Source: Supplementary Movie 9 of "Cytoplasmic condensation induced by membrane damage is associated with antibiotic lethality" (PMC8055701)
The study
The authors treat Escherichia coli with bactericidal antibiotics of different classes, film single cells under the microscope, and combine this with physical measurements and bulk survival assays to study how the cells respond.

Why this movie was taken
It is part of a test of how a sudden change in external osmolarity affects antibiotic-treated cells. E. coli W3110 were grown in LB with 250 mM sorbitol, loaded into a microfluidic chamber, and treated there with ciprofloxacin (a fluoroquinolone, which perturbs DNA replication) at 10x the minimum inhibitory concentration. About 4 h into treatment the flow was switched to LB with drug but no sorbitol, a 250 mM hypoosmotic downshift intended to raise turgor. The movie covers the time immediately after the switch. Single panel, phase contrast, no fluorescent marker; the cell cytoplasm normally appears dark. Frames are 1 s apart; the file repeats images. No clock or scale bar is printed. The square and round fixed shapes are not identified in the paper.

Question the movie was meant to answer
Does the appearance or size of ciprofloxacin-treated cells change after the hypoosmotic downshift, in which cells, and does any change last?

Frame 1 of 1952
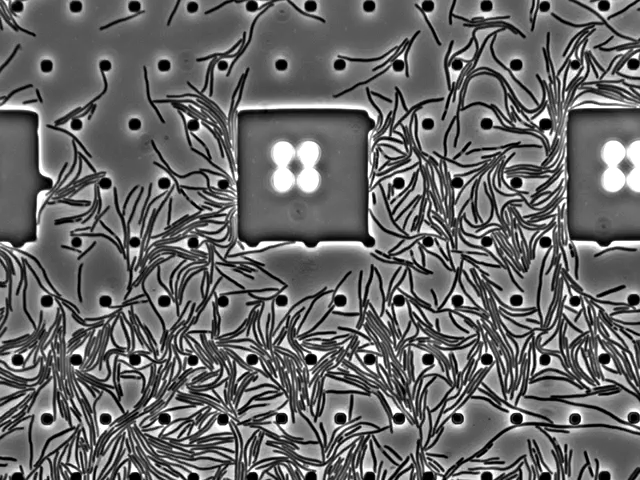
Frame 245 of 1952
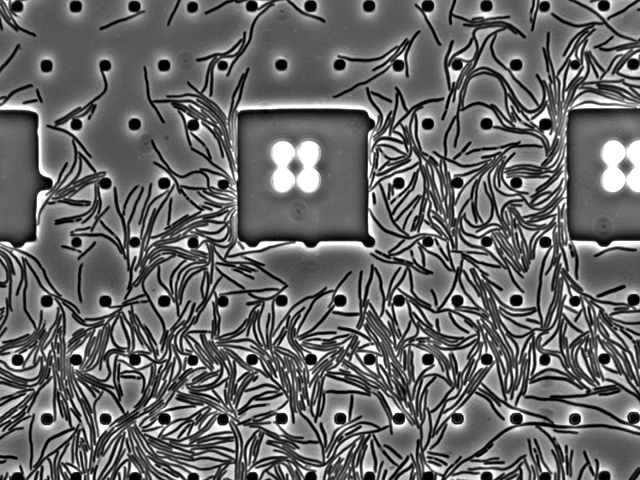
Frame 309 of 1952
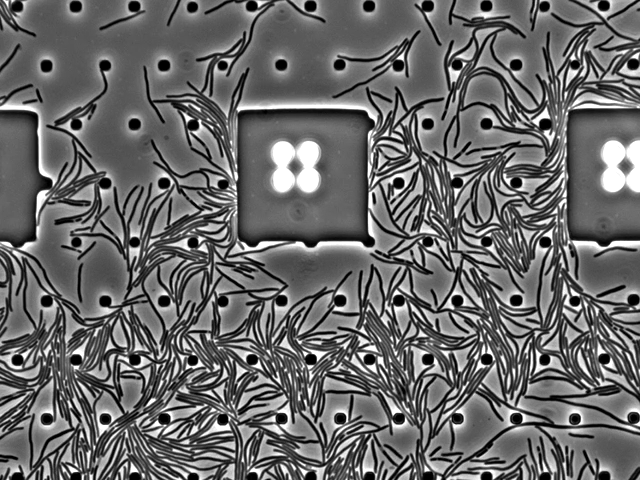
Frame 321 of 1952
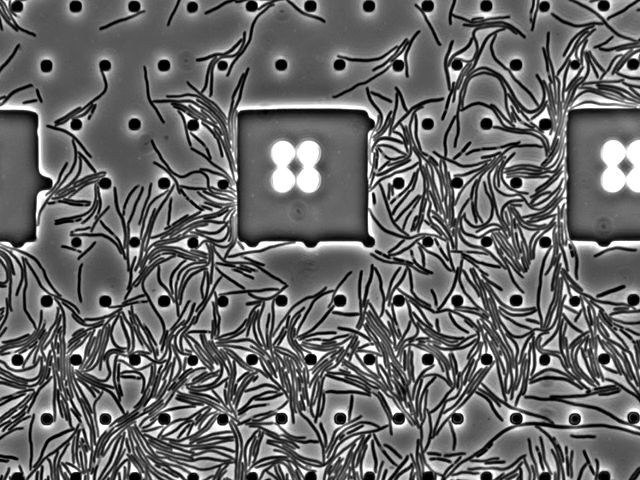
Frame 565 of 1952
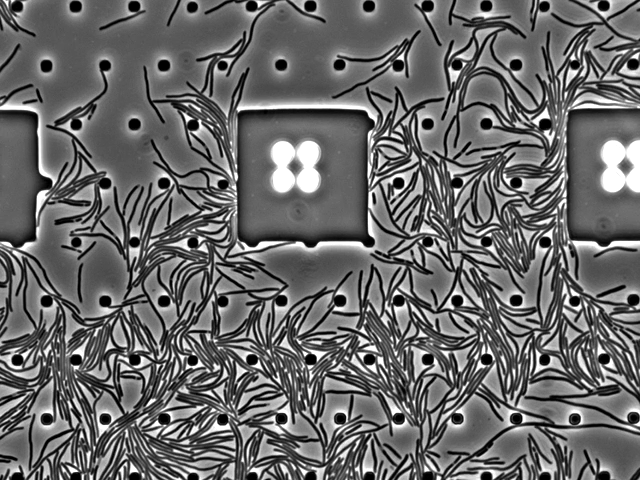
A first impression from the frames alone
Treated cells lack the minutes-long narrowing of untreated cells. Seen: width stays within about 1% of its value in the first seconds for about eight minutes, and no cell I could follow bulges, bursts or pales for good. The study's untreated film, given the same downshift, shows about 5% narrowing by five minutes with area rising. Established: intact cells swell within seconds and then vent solutes through MscL and MscS. Inference: ciprofloxacin cells either swelled very little, for example because the inner membrane already leaks small solutes and holds little turgor, or recovered before the first image. A membrane that leaks ions but keeps macromolecules would stay dark and yet be osmotically unresponsive, so intact looks and a failed barrier could coexist.

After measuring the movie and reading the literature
Ciprofloxacin-treated bacteria stay equally wide after dilution
After sorbitol was removed, ciprofloxacin-treated E. coli in one film kept their typical width while untreated cells in another film slimmed by about 3-4%, but the untreated cells were growing and most treated ones were not, so the cause of the difference is untested.

The cause of this difference cannot be tested in these films: there is no image from before the switch, no tracer for the new medium, and no untreated control whose growth was stopped. What follows is therefore a measured pattern with ranked explanations.

E. coli moved to a weaker medium takes up water, swells within seconds and vents solutes. The first reader saw that ciprofloxacin-treated cells keep their width afterwards, while untreated cells slim, and suggested leaky membranes.

The flat width is real for the typical cell. The median over 74 segments stays within about 1%. Individual filaments vary: of 13 measurable at the end, one narrowed by at least 3%, eight stayed within 3% and four widened. The small early rise is not swelling, because fixed pillars change equally. In the untreated movie 13 of 14 cells ended narrower, by 3-4%. Kanamycin cells were flat, but only five were followed to the end.

The first reader missed a confounder. Untreated cells lengthened by 19% while slimming. The median ciprofloxacin filament lengthened by 0-1%; four of 16 grew by 3-10% and two shortened, and free tips crept out by about half a pixel. The control's width-squared-times-length index fell 2%, then rose 10%, so most of its slimming was not volume loss. Growth arrest plus missed early swelling could explain the contrast without a leak.

Three results speak against that. Narrowing did not scale with growth among control cells (r = +0.42, n = 14). The control's initial 2% dip has no counterpart in treated cells. The few growing ciprofloxacin filaments did not bring the median down. I therefore put growth arrest at about 45% and low turgor at about 27%.

'Unchanged appearance' is too broad. One filament with light gaps filled gradually and was still filled at the end, while another kept its gaps for at least half the film. These were seen by eye in three crops and not counted over the field.

The paper covers most of the biology. It says most treated cells do not respond, about 10% of condensed ciprofloxacin cells fill briefly and revert, and growth is not rescued (Fig. 7c). It also ran a hyperosmotic test and found diminished turgor in condensed and lysed cells. Dark cells with lost contents are known from channel-deficient E. coli. What remains new is a flat median width in mostly uncondensed filaments, in one movie. Whether these have lost their osmotic response is possible (about 12%) and not shown.

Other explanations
(1) Low turgor from a leaky inner membrane (first reader; close to the paper's model). For: the paper measures weaker contraction on hyperosmotic shock in condensed and lysed cells (Fig. 1e); flat width also in kanamycin cells. Against: the paper finds turgor diminished relative to turgid cells, while most isolated filaments measured here look dark and uncondensed; at least 1 condensed filament fills and stays filled. No dye or upshift in this film. About 27%.
(2) Swelling and recovery finished before image 1. No baseline, so untestable. About 15%; compatible with the best explanation.
(3) Slow or late arrival of medium. No tracer, so untestable; wide-open filaments are flat too, which speaks only against shielding by crowding. About 9%.
(4) Optics: coarse pixels, focus drift, halo. Pillars match the small early changes and show no hidden 4% drift. About 4%.
Timing: 19% growth within about 160 s is implausible for E. coli, so 0.5 s per kept image in Movie 8 is probably wrong and time comparison between the films is approximate (inference).

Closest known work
Nearest opened: PMC8055701 (source). Same: this movie, leakage and turgor loss as the cause, most cells unresponsive, no regrowth. Different: it scores condensed cells and gives no width trace in the parts read. Left as new: only the flat median width of mostly uncondensed filaments, and the growth confounder. PMC3869158 (opened, passages): channel-deficient E. coli can lose GFP after hypo-osmotic shock and stay phase dark, within seconds; same point that dark cells can have failed barriers and fast events can be missed; no antibiotic. Not opened, openings seen in search only: PMC6222198 (MscL number and survival), PMC3325977 (volume after hyperosmotic shock), PMC8418109 (length change after hyperosmotic shock). Four searches showed no width course of fluoroquinolone-treated cells after a downshift.

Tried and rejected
Early 1% width rise as swelling: rejected, pillars change equally. Strong elongation suggested by dark tips in a difference image: measured, small in most and 3-10% in 4 of 16. Growth as a per-cell predictor of narrowing in the control: came out against (r = +0.42). Population cross-sections in Movies 8 and 10: discarded, the width cap cut the distribution and walls were sampled. Strict isolation gave too few filaments in Movie 9. Checks gave no output. Gap closing was not counted field-wide.

